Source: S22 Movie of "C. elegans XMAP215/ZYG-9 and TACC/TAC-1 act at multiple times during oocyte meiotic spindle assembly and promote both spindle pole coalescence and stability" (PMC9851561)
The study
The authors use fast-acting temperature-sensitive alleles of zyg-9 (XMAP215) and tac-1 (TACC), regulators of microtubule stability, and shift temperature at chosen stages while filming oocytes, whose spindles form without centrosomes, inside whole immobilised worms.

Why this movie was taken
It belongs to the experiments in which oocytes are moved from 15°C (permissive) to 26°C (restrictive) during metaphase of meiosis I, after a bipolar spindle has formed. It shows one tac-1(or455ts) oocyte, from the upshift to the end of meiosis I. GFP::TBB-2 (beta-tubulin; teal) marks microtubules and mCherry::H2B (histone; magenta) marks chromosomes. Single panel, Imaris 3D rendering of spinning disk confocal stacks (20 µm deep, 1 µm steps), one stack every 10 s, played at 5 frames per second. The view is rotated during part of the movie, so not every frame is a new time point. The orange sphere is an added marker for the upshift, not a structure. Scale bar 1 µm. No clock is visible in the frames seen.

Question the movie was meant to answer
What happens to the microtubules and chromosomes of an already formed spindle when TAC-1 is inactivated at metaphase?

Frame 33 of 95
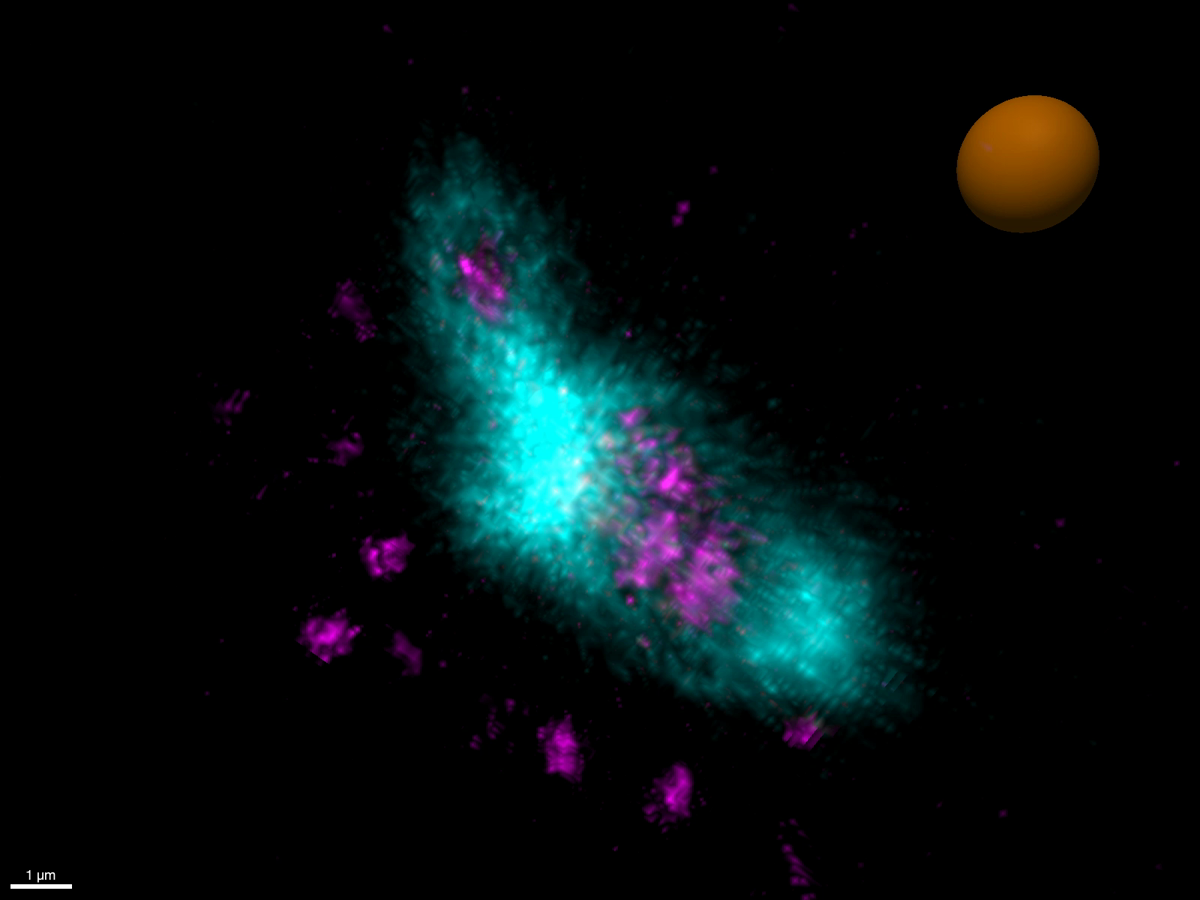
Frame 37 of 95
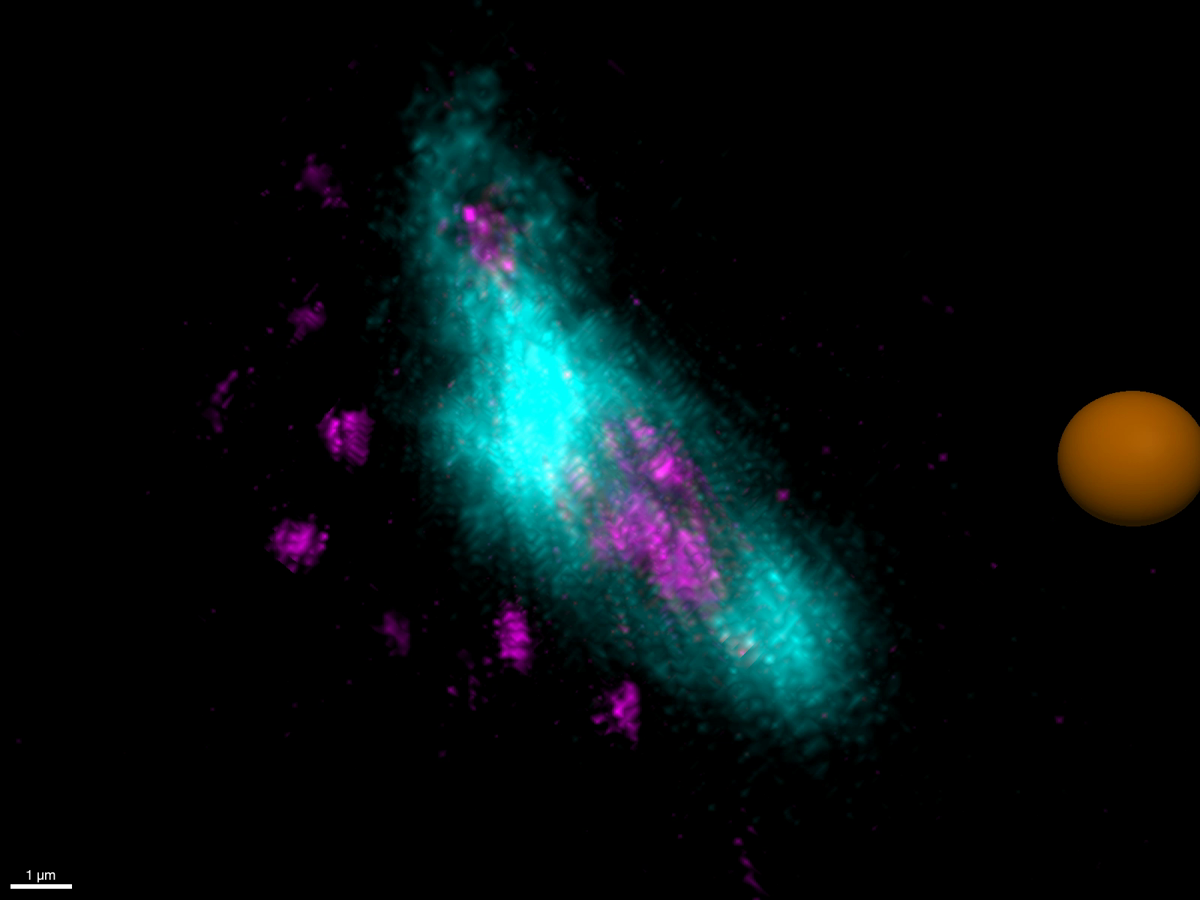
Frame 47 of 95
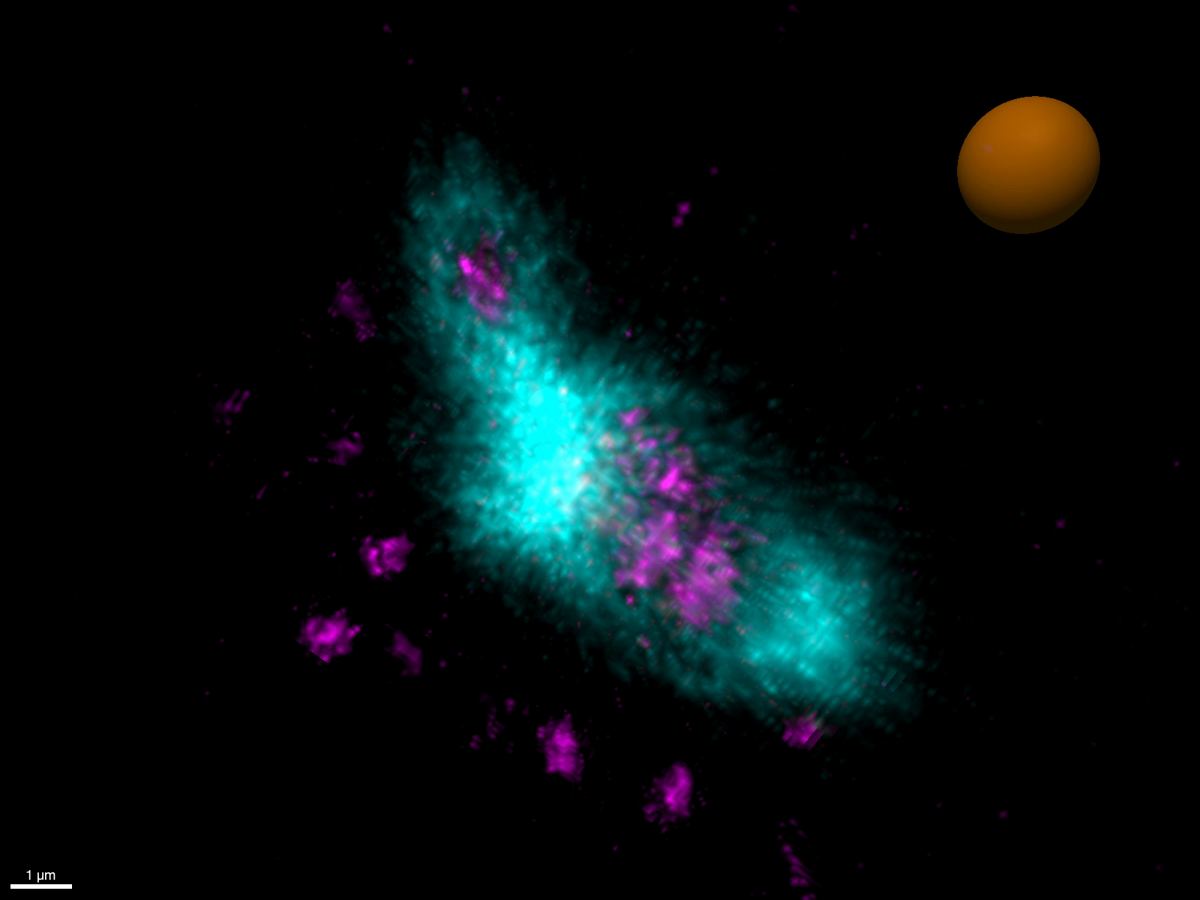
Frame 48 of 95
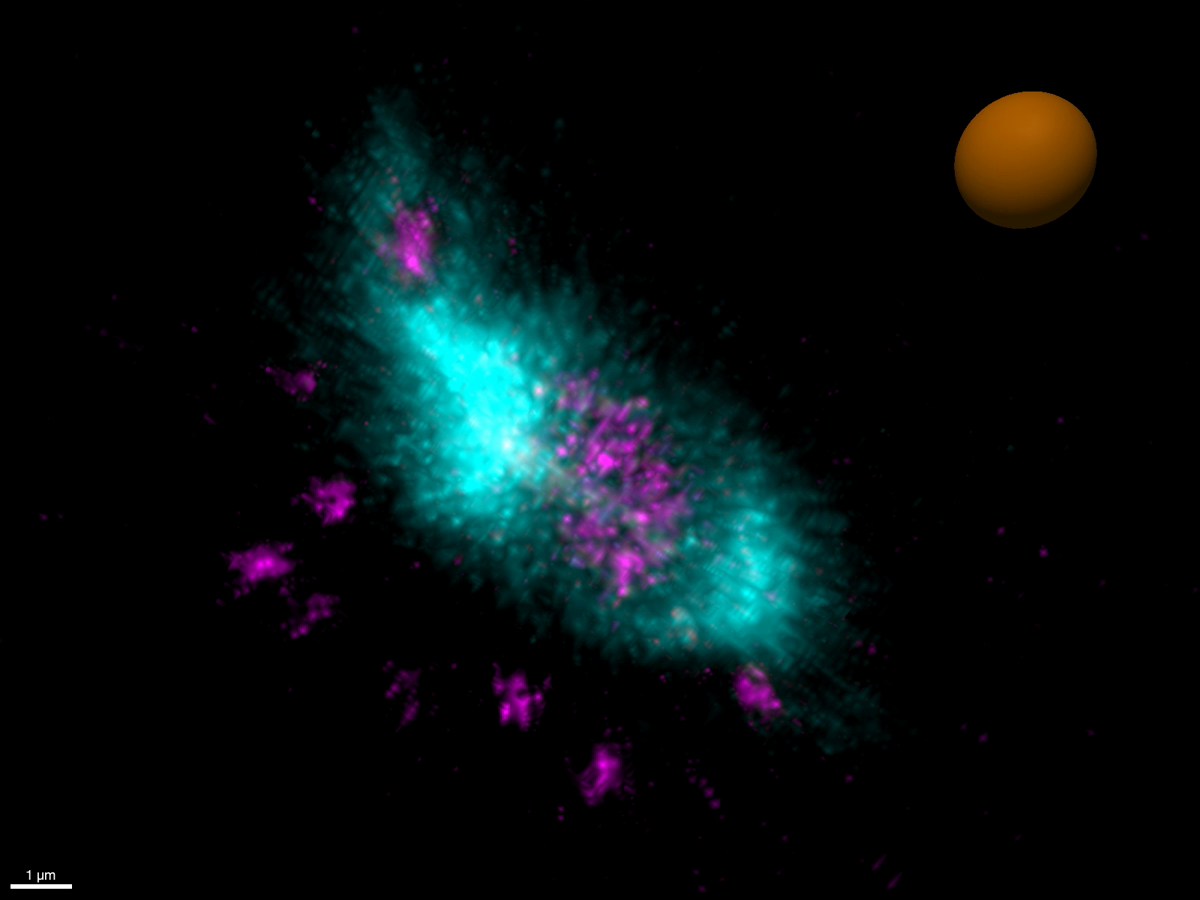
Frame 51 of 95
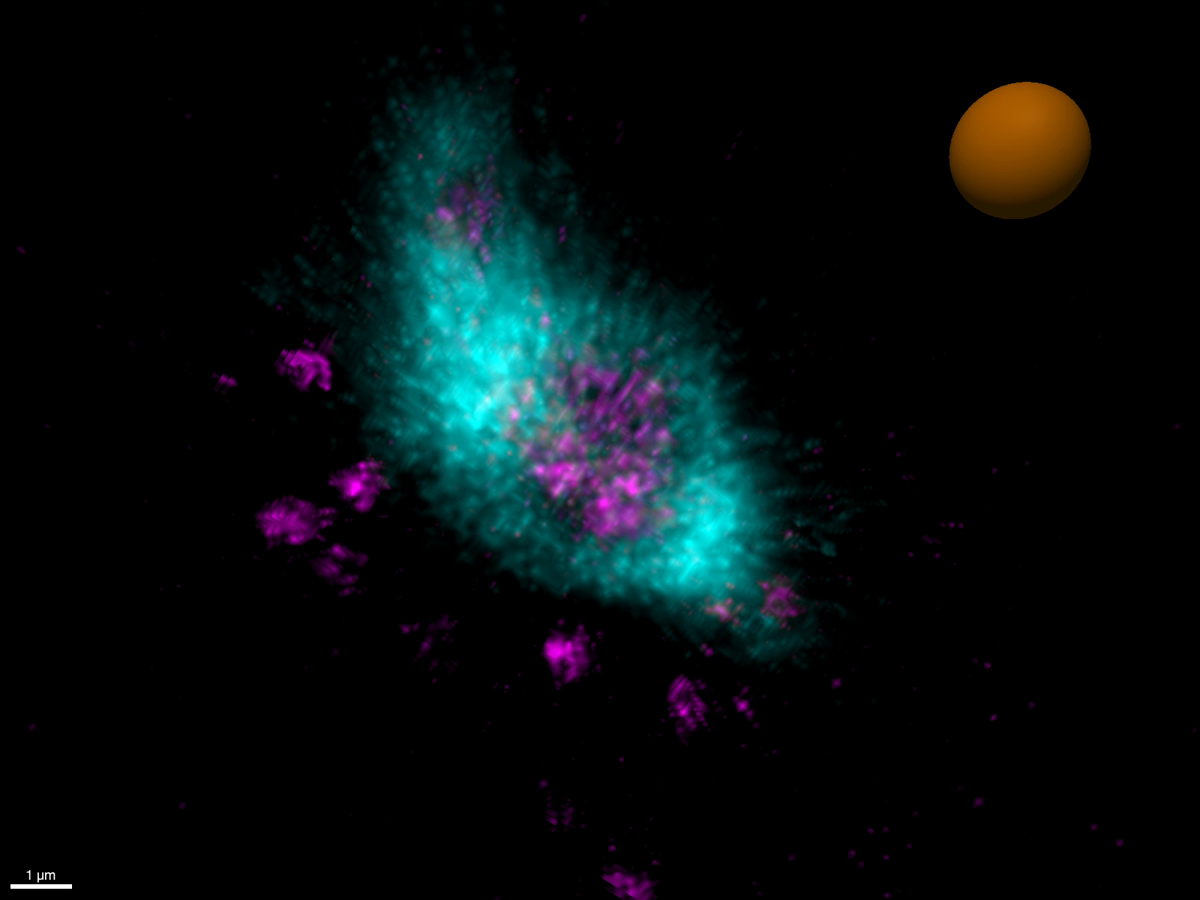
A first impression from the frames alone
A third microtubule arm encloses one misplaced chromosome, making the spindle look tripolar for several minutes. Seen: GFP::TBB-2 forms a tapering then blunt arm around one mCherry::H2B mass. It stays connected to the dominant pole, remains enclosed when the view is rotated (frames 34-47), and lasts until early anaphase. Known: in a zyg-9 oocyte of the same study, ASPM-1 marks an ectopic pole beside a poorly congressed bivalent. Inference: with TAC-1 impaired in a finished spindle, one chromosome may organise its own small pole or half-spindle, or a splayed pole bundle may have carried it out. A single displaced bivalent may be enough to keep an extra pole going.

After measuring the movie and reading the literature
Extra microtubule arm around one stray egg chromosome
In one worm egg cell in which TAC-1 was switched off after the spindle had formed, one chromosome slipped out past a spindle pole and about two and a half minutes later an extra arm of microtubules enclosed it; the source paper already reports this in its text, a figure and the movie's own title.

In C. elegans oocytes the meiotic spindle has no centrosomes, and ZYG-9 with TAC-1 keeps its poles together. What cannot be tested here comes first: this oocyte carries no pole marker or microtubule-growth marker, so where the arm comes from stays open.

The flagged event is real in this one oocyte. One bivalent sits beyond the dominant pole, and a tapered tubulin arm, continuous with that pole, surrounds it until early anaphase. Tubulin just beyond the chromosome rises from 8-23 grey levels (frames 15-31) to 32-69 (frames 33-70), while boxes at the same radius fall on average; two of them rise at frames 66-68 as the shortening spindle enters them. Display gain does not explain it. Frames 33-47 are one time point in rotation and frame 60 is a repeat, so the arm lasts about 26 time points, about four minutes.

The chromosome reaches the outside of the pole by frames 15-18, about 2.5 minutes before the arm. At frame 31 the strongest far-side tubulin is a patch about 2 um out; by frame 33 the arm is continuous. This speaks against a visible bundle carrying the chromosome out, and weakly against nucleation from the chromosome. The patch may be clipped by the imaged volume.

The source paper reports the event: the movie is titled for it, the Results describe ectopic bundles and partly split poles, with ectopic poles in 8 of 18 tac-1 and 0 of 19 control oocytes, associated with 9 of 11 congression errors, and Fig 6H arrows both features, with the pole split into a V. PMC9757581 independently finds pole splitting after acute ZYG-9 loss and similar phenotypes after TAC-1 depletion.

Among three other metaphase-upshift mutant movies, none shows a lasting arm around one chromosome; two show an extra focus or bundle, and S20 shows a displaced bivalent with no evident extra focus beside it. Two control movies show no arm, though neither is a metaphase upshift.

I checked whether displacement generally comes first. It does not in the published montages: of 10 mutant oocytes with arrowed congression errors, an ectopic pole or bundle is marked first in 5, in the same frame in 3, and never in 2; the chromosome is marked first, with a pole later, in none. Even here another ectopic bundle was present by frames 17-23. What remains beyond the paper is the timing of one arm in one oocyte, too little to reverse the authors' suggestion that unstable poles disturb alignment.

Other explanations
(a) The chromosome nucleates its own half-spindle: about 15%. For: enclosed, and in place before the arm. Against: about 2.5 min with almost no far-side tubulin, then signal strongest about 2 um away rather than at the chromatin. Not excluded.
(b) A splayed pole bundle carried the chromosome out: about 5%. Against: the chromosome left before a bundle was visible there. A bundle below display threshold is not excluded.
(c) Rotation, overlap or display artefact: about 5%. Against: enclosure holds in the rotation (one time point, limited angle), and side boxes do not rise until frames 66-68.
(d) A displaced bivalent is enough to keep an extra pole going: not tested. Against: S20, and 2 of 10 mutant montages with congression errors (S10A,G) carry no ectopic-pole arrowhead.

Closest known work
PMC9851561 (source, opened): same oocyte, same arm, same chromosome.
PMC9757581 (opened, passages): acute ZYG-9 removal from formed spindles splits poles within minutes; TAC-1 depletion similar. Same instability; differs in metaphase arrest, and the passages read do not follow one chromosome in an arm.
PMC8963883, PMC7328010 (abstracts only): pole splaying without dynein; ZYG-9 in early pole coalescence.
Left as new: only the finer timing in one oocyte (arm about 2.5 min after displacement, first as a distal patch).

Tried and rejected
Automatic tracking of the chromosome drifted to the metaphase plate and was discarded; positions were re-seeded by hand. Frames 34-47 and 60 were dropped as time points. Total tubulin was not used because of saturation; lateral tubulin is contaminated by the pole. The idea that misplacement generally precedes the extra pole was checked against Figs 6 and S10 and rejected (0 of 10 montages).

